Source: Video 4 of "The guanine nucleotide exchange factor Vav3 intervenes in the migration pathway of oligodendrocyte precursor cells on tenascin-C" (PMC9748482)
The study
The authors grow oligospheres, floating clusters of oligodendrocyte precursor cells (OPCs), from the cortex of embryonic mice with or without the Rho GTPase regulator Vav3. They plate whole spheres on different coatings and film them to test how the substrate, Vav3 and Rho GTPase signalling affect OPC behaviour.

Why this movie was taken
It is an example from the time-lapse migration assay. The label in the frames reads "Vav3+/+ on Ln1": wild-type spheres on laminin-1 (10 µg/ml over poly-L-ornithine). The label mentions no inhibitor. It is a single greyscale transmitted-light view with no fluorescent marker described. More than one sphere or cluster can be in the field. The methods give one image every 8 min for 24 h at one fixed position per well, at 37°C; the file has 129 frames, so whether it covers the whole 24 h is unsure. No clock or scale bar is visible in the sample frames.

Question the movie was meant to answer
How do wild-type oligospheres and their cells behave on laminin-1 over time, including any change in cell position, number outside the sphere, speed and shape?

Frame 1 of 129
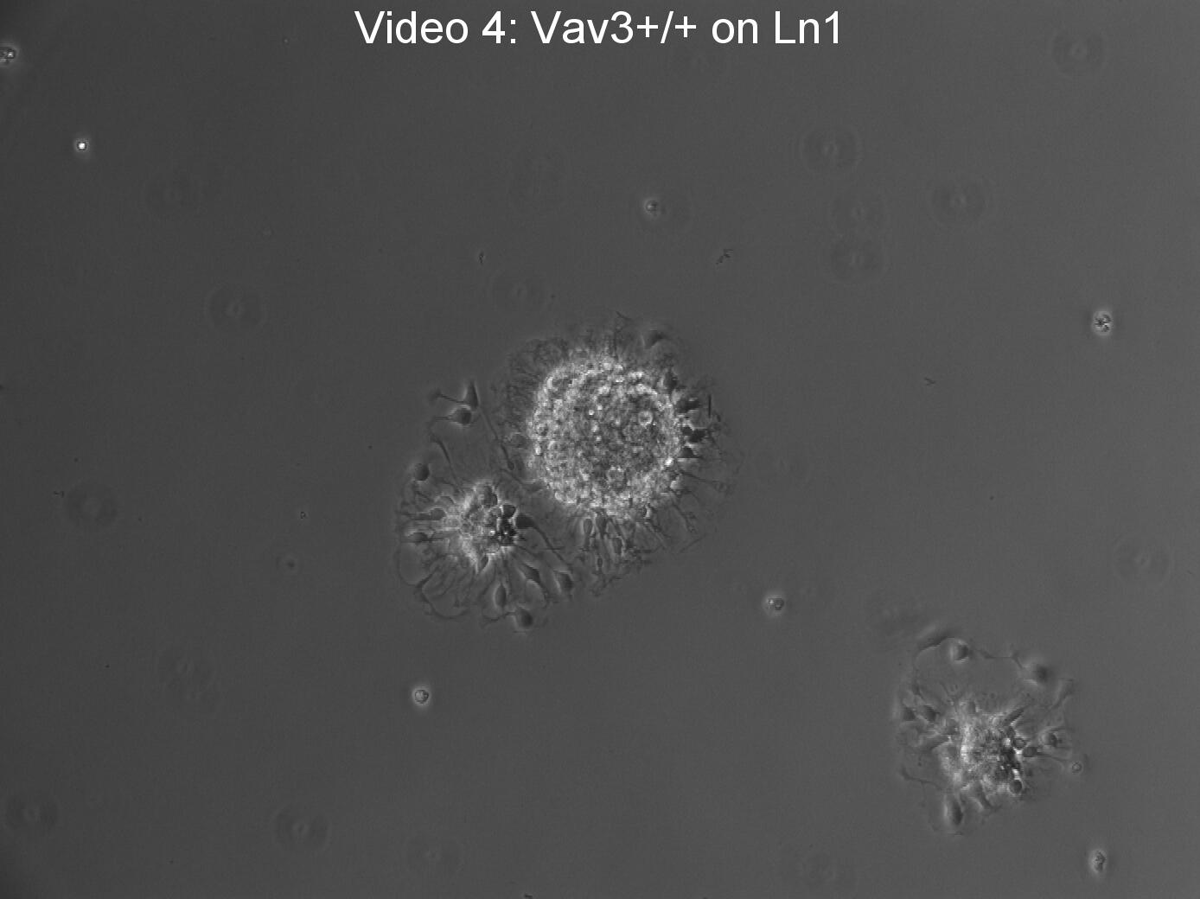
These oligospheres are packed balls of oligodendrocyte precursor cells (OPCs), the cells that in the brain migrate out and later become myelin-forming oligodendrocytes. Once a sphere touches an adhesive surface, its outer cells can grip it and crawl out. From other work, OPCs bind laminin through integrins such as α6β1, and Rho GTPases turn that adhesion into movement: Rac1 and Cdc42 drive actin-based protrusion, while RhoA promotes contraction. Vav3 is an exchange factor that activates these GTPases. Here it is intact, so the movie probes how normal OPCs disperse on laminin-1.

The spheres have already attached and begun to release cells. The large sphere is still a thick, phase-bright mass, but a fringe of thin processes and flattened, darker cells surrounds its base, so its lowest cells are spreading on laminin while most remain stacked above. The two smaller clusters are further dispersed, with shrunken cores ringed by single cells, probably because they had fewer cells to unload. Many of these cells have a compact soma and one or two long processes pointing radially, the polarised shape expected of migrating OPCs. Most still lie within a few cell lengths of their cluster, and the laminin beyond is nearly empty. Whether they are moving, and how fast, one frame cannot say.

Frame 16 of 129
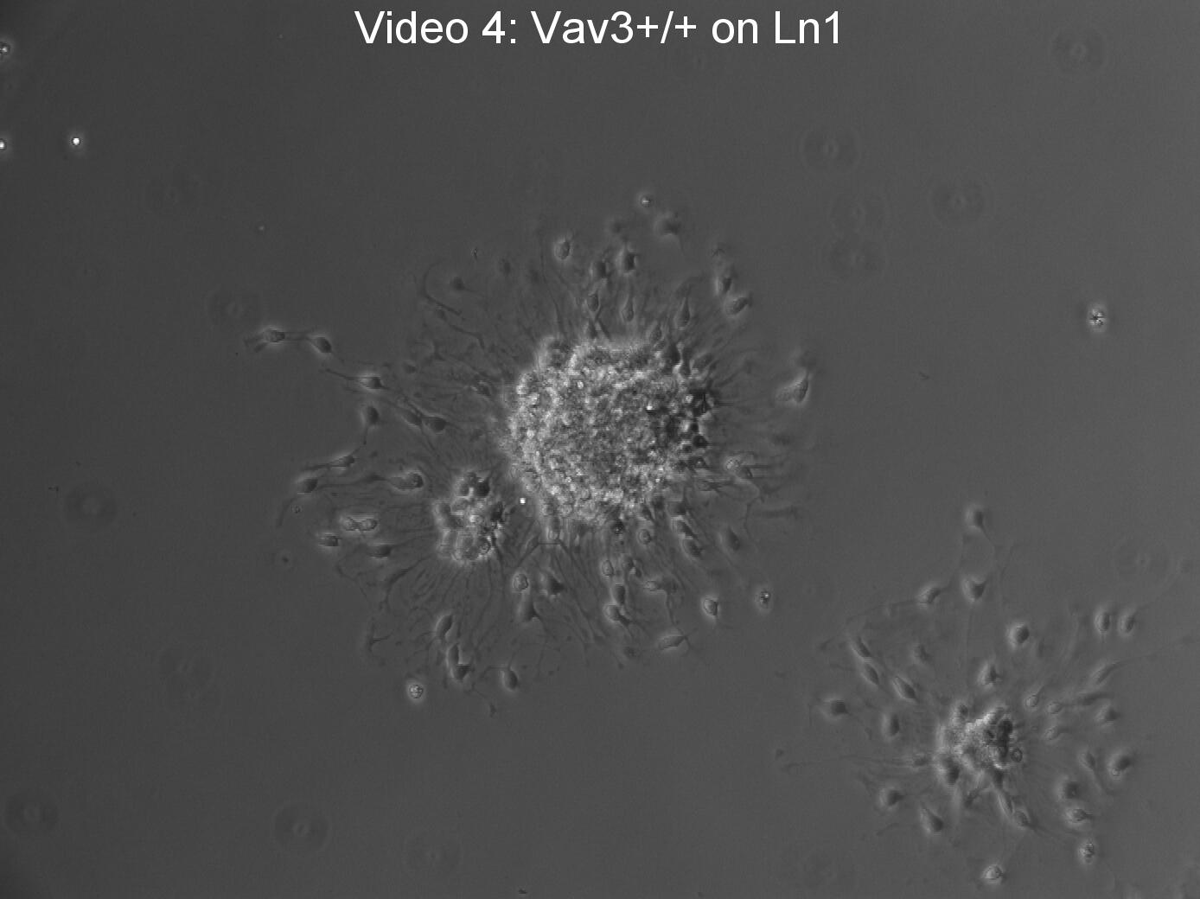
The OPCs are migrating out of all three clusters, and mostly straight outward. Around the large sphere the order is clear: a dense fringe of radial processes lengthens first, then compact somata appear along and beyond it, so a ring of separate cells now lies where the laminin was empty. This fits leading-process migration, with Rac1/Cdc42-type protrusion gripping laminin and contractility then pulling the soma forward, though neither activity is visible here. If the 8-min interval holds, this took about 2 h, too fast for division alone to supply so many cells, which have roughly doubled outside the cores.

The large sphere's core has broadened a little but is still fairly round, probably because its basal cells are starting to spread while many cells remain stacked inside. The smaller clusters keep only compact remnants. On the far left, several cells advance in a loose line linked by processes, but most travel singly. The outward bias may reflect crowding and contact repulsion near the spheres, since the laminin coating should offer no gradient.

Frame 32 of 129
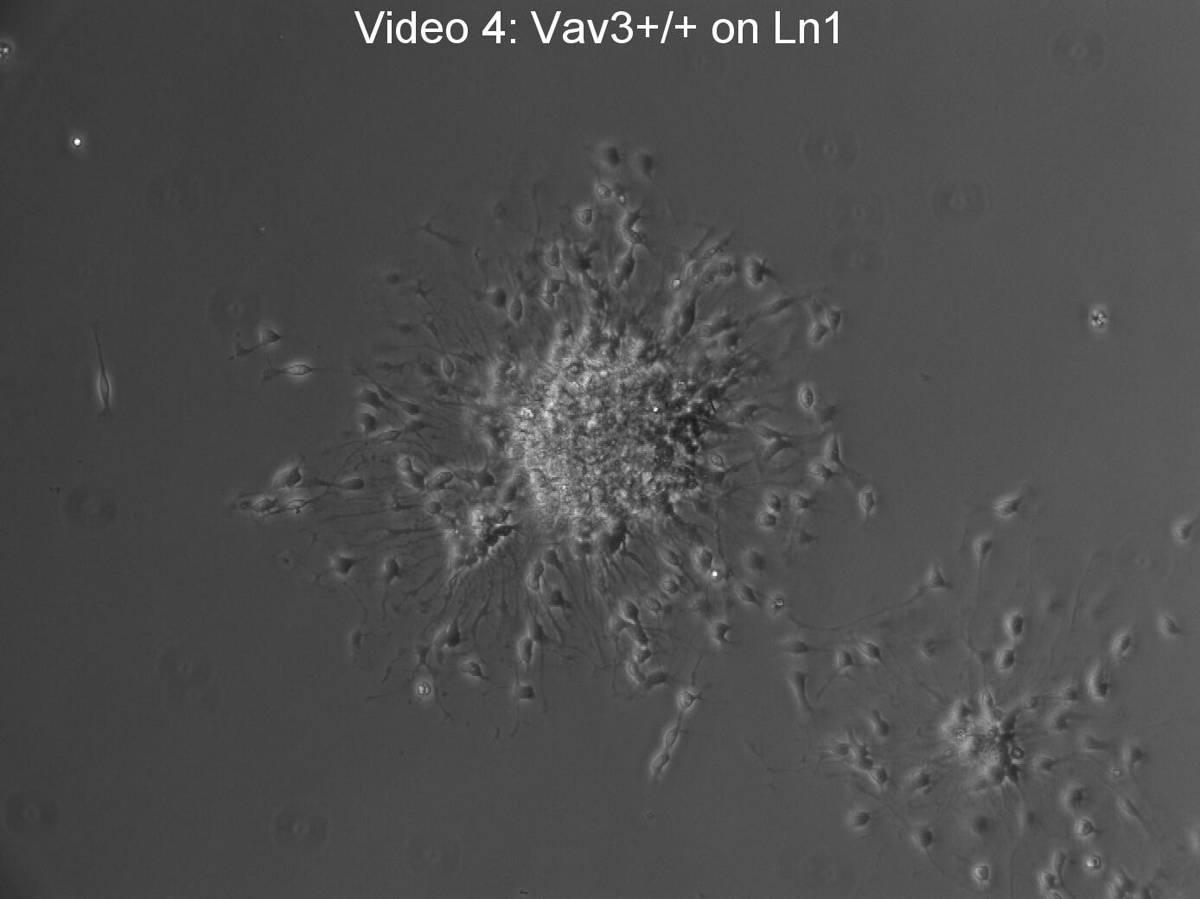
The OPCs keep leaving the spheres, and their individual speeds now diverge. Most of the halo around the large sphere has advanced only a few soma lengths and filled in behind its edge. One leader has meanwhile broken from the loose line on the far left and crossed much farther alone, so that line was not a stable chain. Once isolated, this cell became slender and bipolar, lying across its outward path. Cells probably lose their outward bias when neighbours no longer crowd them, as contact repulsion would predict, but this is one cell.

The large sphere's margin is fraying into elongated cells, while its thick interior still supplies migrants. The adjoining cluster is flattening into the halo. Cells of the separate cluster now reach the field edge and, with long thin processes, the gap toward the large sphere. Cells moving out of view would make counts there too low.

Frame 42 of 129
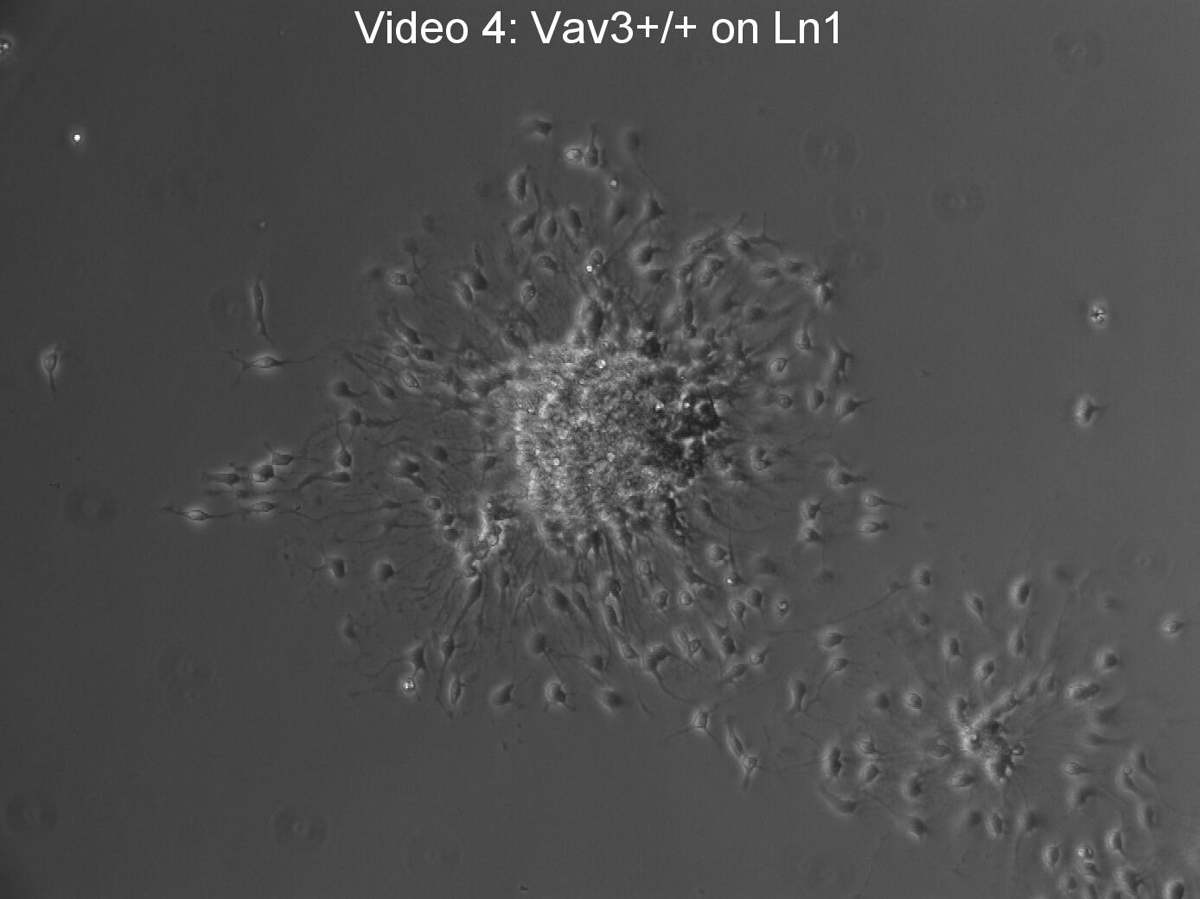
The OPCs are migrating in fits and starts, so release from the large sphere now raises local density more than it widens the halo. Over about 80 min its edge has barely moved on most sides, while the fringe behind has filled with separate somata. The far-left group has pushed on most clearly, led by a cell extending a process onto bare laminin.

The solitary cell on the left stayed slender and nearly still, then became compact as it shifted farther outward. This fits a pause with processes gripping both ends, probably followed by rear release and contraction. It also weakens my suggestion that isolation removes outward bias.

A leader from the separate cluster has crossed alone about five soma lengths. That cluster's core is now a thin remnant, and the adjoining one is reduced to a narrow clump, while the large core remains thick. Cells from both halos are closing the gap between them, so outward movement there should soon meet opposing neighbours.

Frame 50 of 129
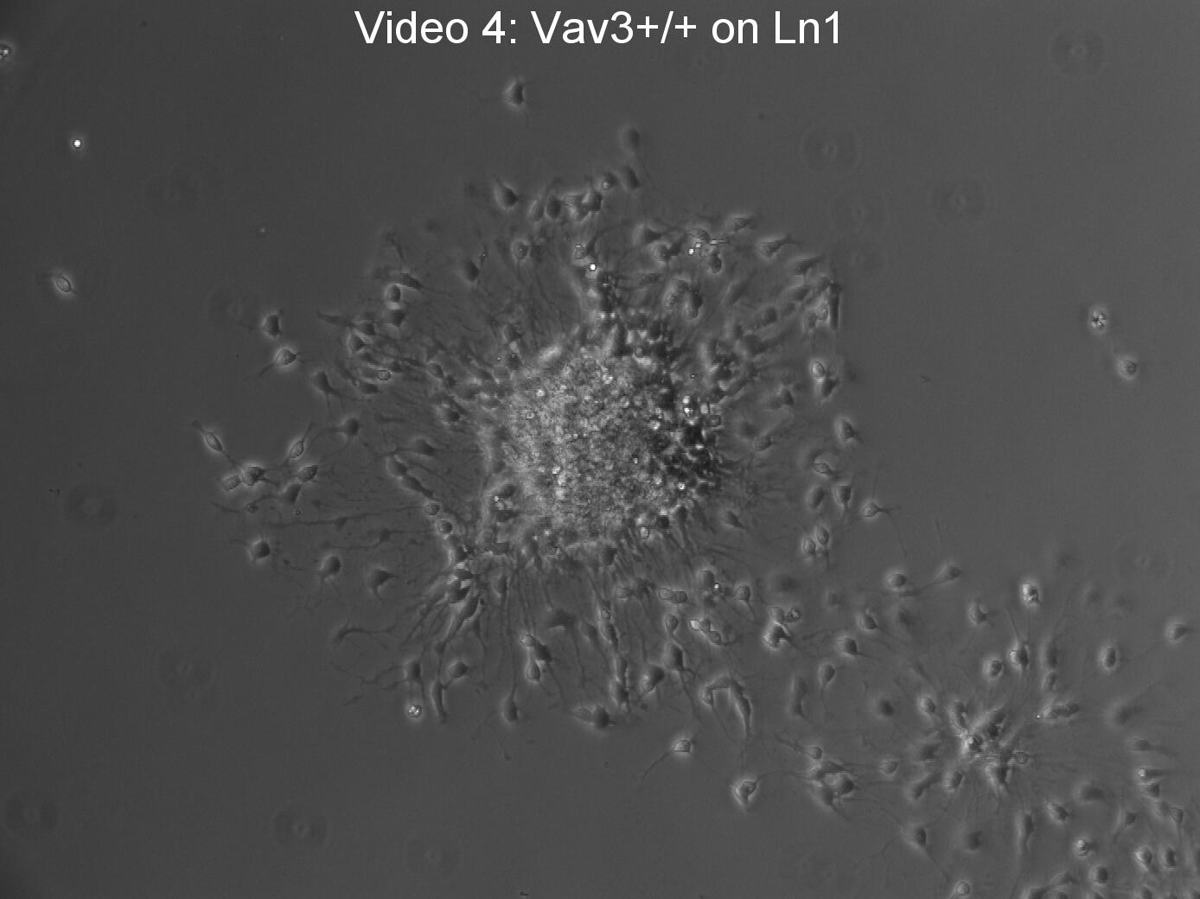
The OPCs are still motile, but they repolarise often enough that an hour of crawling (about 64 min) has hardly widened the large sphere's halo. In the far-left group, the leader gave up its long process, became compact and moved back toward the sphere while a neighbour sent a new process outward. No cell blocked its path, so this is probably spontaneous loss of front polarity, with the old process retracting by RhoA-type contraction, rather than contact repulsion. The solitary cell beyond them drifted briefly inward, then sideways by several soma lengths, which revives the idea, doubted at frame 42, that isolated cells lose their outward bias.

An OPC at the rim of the separate cluster is dividing. It drew in its processes, stayed a bright ball for about 32 min, and at frame 50 is pinched into two lobes. Division therefore adds cells outside the spheres, beside release.

The adjoining cluster has opened into a fan of elongated cells, and somata line up radially below the sphere, perhaps following shared tracks. The thick core persists. In the gap, the two populations now intermingle without a clear boundary.

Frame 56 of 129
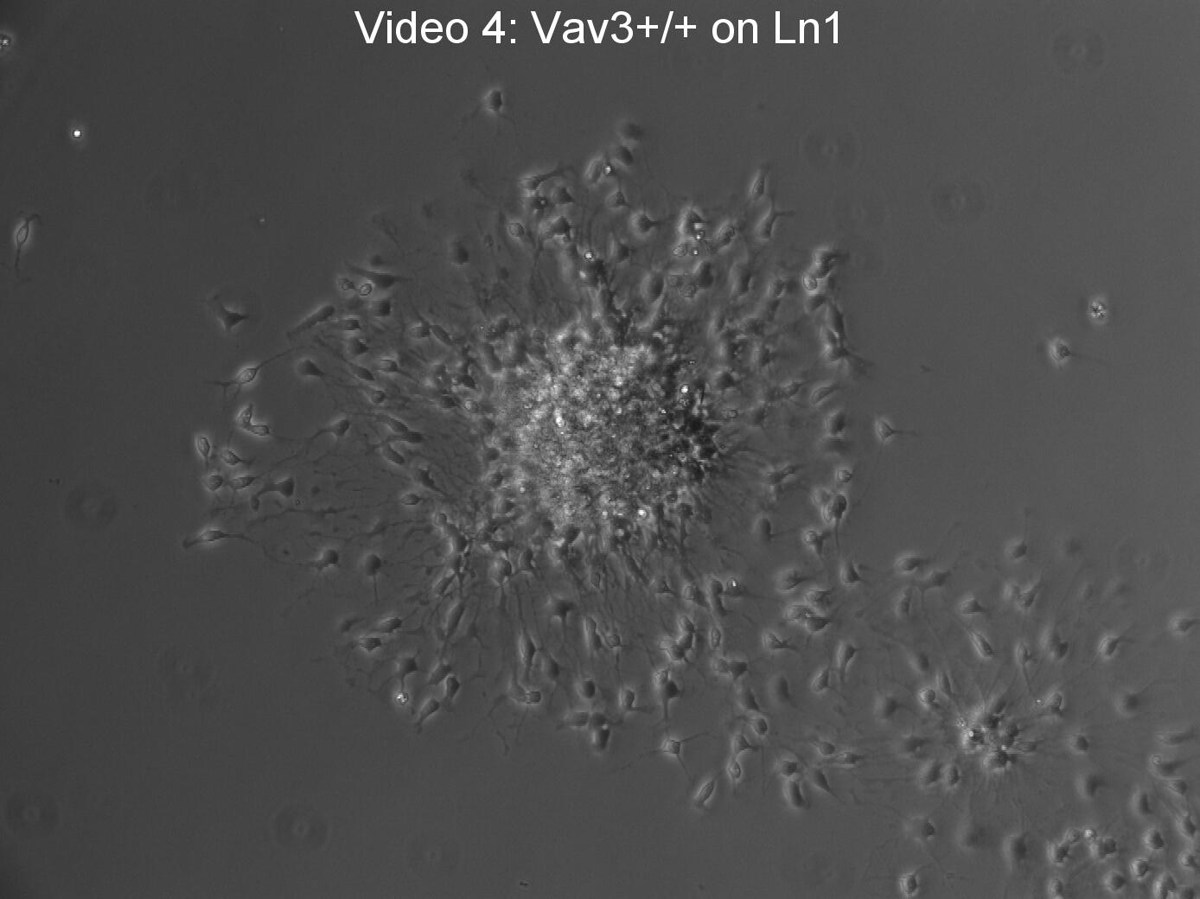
The OPCs are still crawling actively, but they reverse and turn so often that about 48 min of movement barely widens the large sphere's halo. The far-left leader stretched outward, then shortened and came back to roughly where it started, while a neighbour sent out a long front and advanced about two soma lengths. This repeats the extend-and-retract cycle seen earlier, probably as Rac-type protrusion gives way to contraction.

The dividing cell at the separate cluster's rim has completed cleavage. Within about 16 min its two lobes parted into flat daughters, and the outer one then moved away, so OPCs resume migration soon after mitosis.

Isolated cells show how weak the outward bias is. The solitary cell on the left ran outward for about 16 min, then slowed, turned and became bipolar near the field edge. The separate cluster's lone leader turned and moved about three soma lengths toward the large sphere, trailing a process. Both fit polarity that each cell resets for itself.

Below the sphere, the radial files and the lower-left bundle are loosening into separate cells, so my shared-track idea now looks weaker. The core's margin is more ragged, but its thick interior persists.

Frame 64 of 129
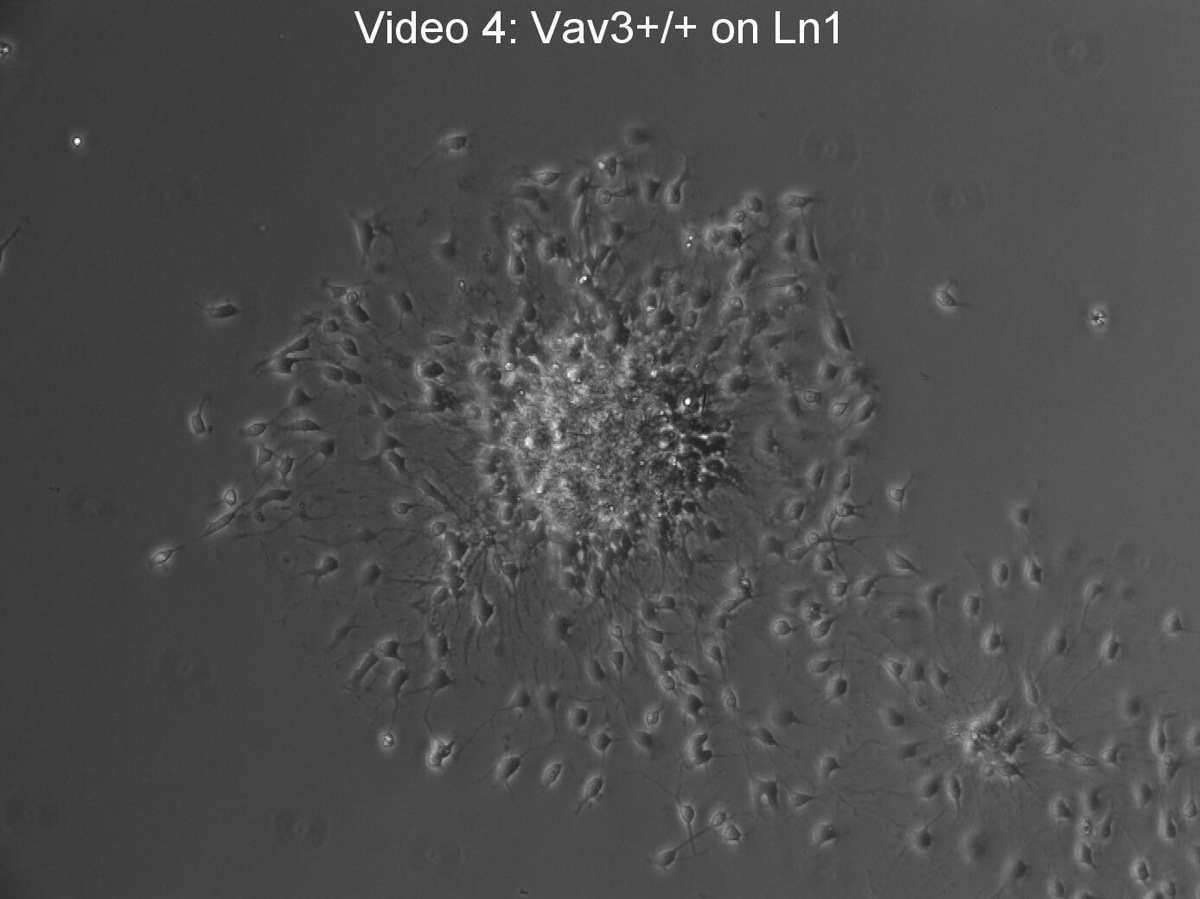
The OPCs are dispersing unevenly, because each cell holds its polarity for a different length of time. Over about 64 min, cells below the large sphere moved roughly two soma lengths outward and spaced apart, widening the halo there. Many have left the radial fringe of processes behind, so they are probably crawling individually on laminin. Contact repulsion could explain the spacing.

The far-left leader advanced early, then stalled with a long process still stretched back toward its followers. This probably reflects a front that has attached ahead of a rear that has not released. The leader above the sphere instead turned back and sideways. The separate cluster's lone leader kept crawling toward the large halo for another four or five soma lengths, so after its turn it has held one direction for well over an hour. A guidance cue is possible, but persistence alone would suffice.

The solitary left cell's soma has left the field, so counts now miss it. The thick core persists.

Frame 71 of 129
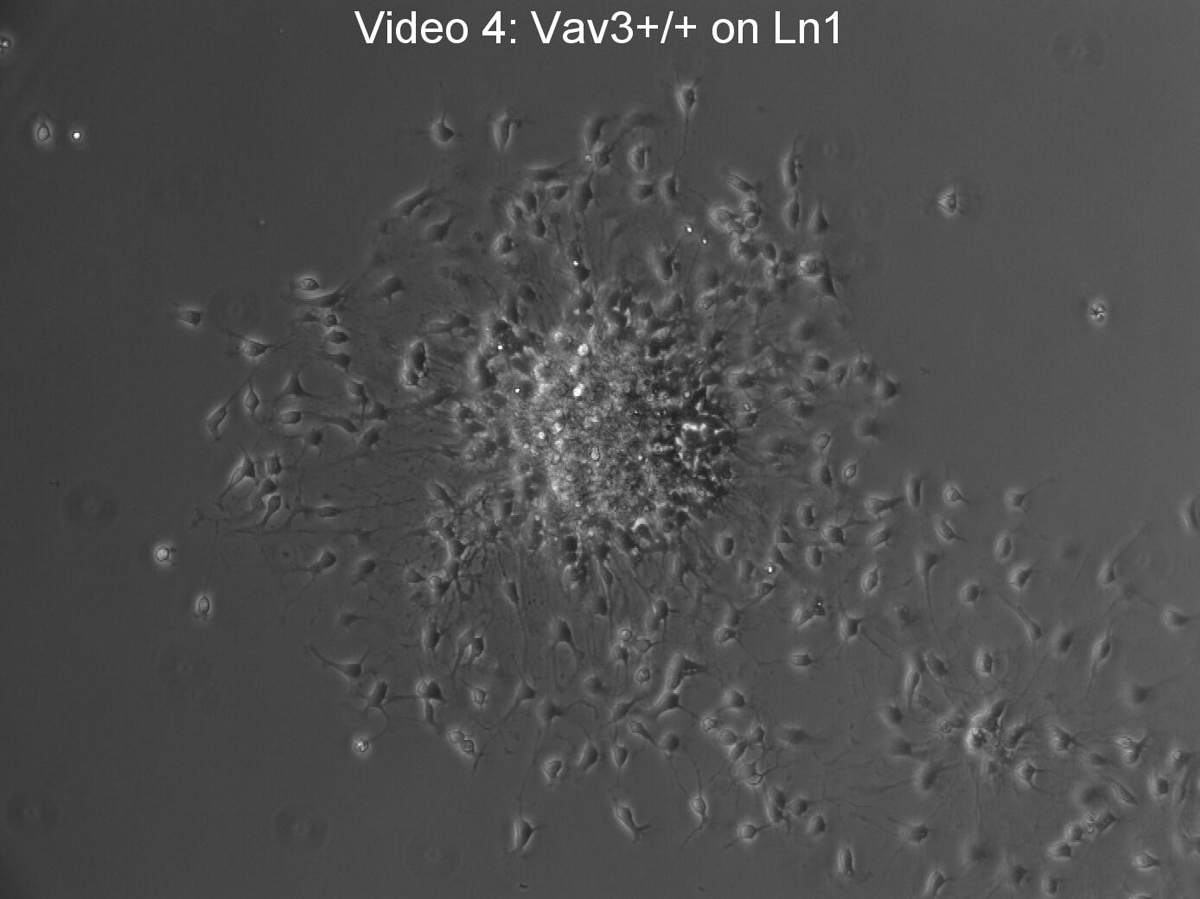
The OPCs keep dispersing, and over about 56 min their directions again depend on each cell's own polarity more than on the sphere. Above the large sphere, one cell advanced steadily outward by three to four soma lengths, trailing a long process. Several cells below also pushed onto bare laminin. The lone cell opposite crept a little farther toward the halo, then turned sideways and slightly away, which weakens the idea of a guidance cue. The solitary left cell I counted as gone apparently re-entered and ran several soma lengths parallel to the halo's edge, so cells also cross the field boundary inward.

The far-left leader lost its rearward process and became round and bright without advancing, while its follower slipped past and turned along the halo's edge. The leader briefly put a process out again and then rounded once more, so repeated retraction or weak adhesion is likelier than entry into mitosis.

The separate cluster's core has shrunk further, while the large core stays thick.

